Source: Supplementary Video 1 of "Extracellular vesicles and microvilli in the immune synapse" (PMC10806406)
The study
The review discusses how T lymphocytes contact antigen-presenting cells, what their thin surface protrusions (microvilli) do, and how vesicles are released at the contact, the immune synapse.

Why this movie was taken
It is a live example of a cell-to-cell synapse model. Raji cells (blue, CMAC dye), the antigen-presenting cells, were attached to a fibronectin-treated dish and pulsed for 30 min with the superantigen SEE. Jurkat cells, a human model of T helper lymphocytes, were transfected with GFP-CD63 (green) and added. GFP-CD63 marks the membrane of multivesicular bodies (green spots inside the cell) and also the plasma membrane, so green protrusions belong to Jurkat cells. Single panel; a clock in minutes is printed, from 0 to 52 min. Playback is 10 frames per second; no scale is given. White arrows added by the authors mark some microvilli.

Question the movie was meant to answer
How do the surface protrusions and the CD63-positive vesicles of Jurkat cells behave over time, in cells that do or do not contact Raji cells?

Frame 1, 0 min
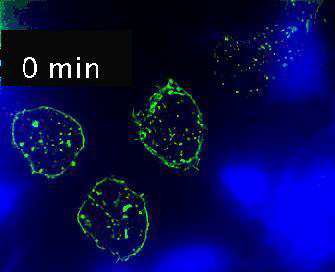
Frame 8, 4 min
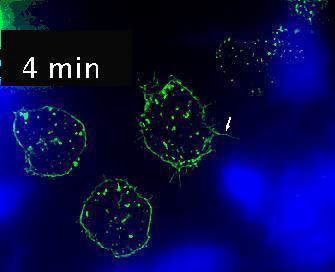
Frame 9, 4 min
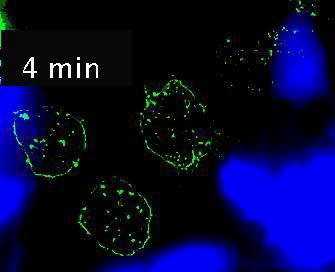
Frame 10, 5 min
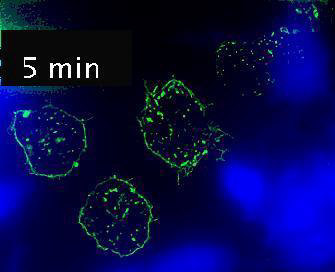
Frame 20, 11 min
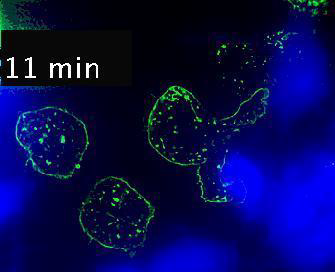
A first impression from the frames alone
A lasting CD63 spot on the rim lies where a Jurkat-to-Jurkat process is later seen. Seen: the left cell has a bright CD63 spot at nearly the same rim position through most of the movie. When the focal plane changes at frames 85 to 86, a thin process to the lower Jurkat cell emerges at or very near that spot. The notes describe the process only at the end. Inference: the spot may be the base of a bridge lying above the earlier plane, so the bridge could be much older than 50 min. It could be a membrane nanotube, a post-mitotic bridge between sister cells, or a long microvillus touching its neighbour. The lower cell is used as the non-contact control, so a link to a possibly Raji-engaged cell would matter.

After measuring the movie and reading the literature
Lasting membrane spot beside a cell-to-cell bridge
In one pair of T cells, a bright CD63 spot stayed on the edge of one cell for the whole 52-minute movie, 3-4 pixels from where a thin bridge to the other cell showed up in the only two frames taken at a different focus; whether spot and bridge are linked, and how old the bridge is, cannot be tested here.

The tests that would decide this case cannot be run: there is no z-stack, no marker of actin, tubulin or midbody, and no frame before 50 min in the plane that shows the bridge. What follows is one spot and one process in one cell pair of one movie.

The legend presents the two Jurkat cells at the left as cells without a synapse. The upper one carries a bright CD63 spot on its rim. It was tracked in 89 of 89 frames and lay within 2 pixels of the rim in 84 of 84 frames before the focus change. Among 64 bright objects followed in the two cells it is the most persistent by a factor of two in minimum intensity, and the least mobile. It moves with its cell.

A thin process to the lower cell is seen in frames 85 and 86 only, partial and then continuous. In the central cell these two frames resemble each other and no other frame in the movie, and all cells change to smooth outlines with dark nuclear areas. When the usual plane returns at frame 87 the process is no longer seen. The process base is 3-4 pixels from the spot. The first reader's observation is therefore right, with "near" and not "at".

The inference that the spot is the base of an old bridge is possible but undecided. For it stand the spot's uniqueness, its closeness and the dependence of the process on focus. Against it: spot and process are sharp in different planes; the spot sits beside the process; an opening of the rim seen by eye in frame 86 is not seen in frame 85, was not found by a rim profile, and weak rim near the spot is common, in 71 of 84 frames; the lower cell has no matching spot. Since the spot faces the neighbour throughout, a new contact would form nearby anyway. I put a shared structure at 0.55 and an old bridge at 0.5.

The kind of bridge is also open. Equal cell sizes and vesicles away from the partner in frames 85-86 suit sister cells, but vesicle position disagrees in the usual plane, and secreted midbody remnants are poor in CD63. Nanotubes between immune cells are known, and CD63 occurs in isolated nanotubes of U2OS cells, the nearest result that I opened.

The source text passages read and all four figures do not mention the bridge. The original 2016 article was not reachable. The practical value is a caution for this movie only: the two comparison cells were joined by a process at 50-51 min, so they may not be independent.

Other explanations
1. Coincidence: a docked multivesicular body or membrane fold on the facing rim. About 0.4. For: different plane, beside the process, faces the neighbour anyway, weak rim nearby in 71 of 84 frames. Against: no other of 64 seeds lasts like it. Note the spot is within 3 px of the exact nearest point in only 45 of 84 frames (median 2.8, maximum 10.4; 4.9 and 6.0 in frames 85-86), so facing geometry explains its place only roughly.
2. New bridge or microvillus formed near 50 min (question of age, separate from 1). About 0.5. For: partial in 85, complete in 86 about 36 s later; nothing seen before. Against: appearance and loss coincide with the focus change and its reversal.
3. Adhesion point on the dish. About 0.05. Against: moves with the cell.
4. Compression, display or repeated frames. Below 0.03. Against: consecutive frames all differ; the process appears in two different frames.

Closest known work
Nearest opened: PMC11383530 (by keyword): CD63 detected in tunnelling nanotubes of U2OS cells, with CD9 and CD81 abundant. Same: CD63 in cell-to-cell tubes. Differs: not lymphocytes; no lasting spot at a root. What is left as new is only one long-lived CD63 spot beside one Jurkat-Jurkat bridge.
PMC7869423 (by keyword): review; nanotubes between immune cells, arising by outgrowth, after contact or from division. No CD63 root spot.
PMC3382630 (by keyword): nanotube formation in Jurkat cells enhanced by Nef. Same cell line, other stimulus.
PMC7994562 (by keyword): secreted midbody remnants low or undetected for CD63; evidence against a CD63-rich remnant.
PMC7176721 (by keyword): midbody proteome includes CD9; no CD63 match returned.
PMC10390626 (by keyword): ESCRT vesicles at the division bridge; no CD63 match returned.
PMC2714829 (title and abstract only): CD63 and other tetraspanins at the HIV virological synapse.

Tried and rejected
Aligned averages before frame 84: no faint bridge, but the codec zeroes much of the gap. Bright-pixel fraction as focus measure: not specific. Rim opening as sign of a bridge root: not confirmed by profile and not specific. Co-movement as sign of tethering: displacements differ (+7.3,-0.7 versus +3.0,-2.5 px). Lasting spot at the lower cell's end: none. Vesicle position as proof of sister cells: not consistent in the usual plane. Size ratio with the central cell: segmentation failed. Blue-channel drift: limited by blur and saturation.

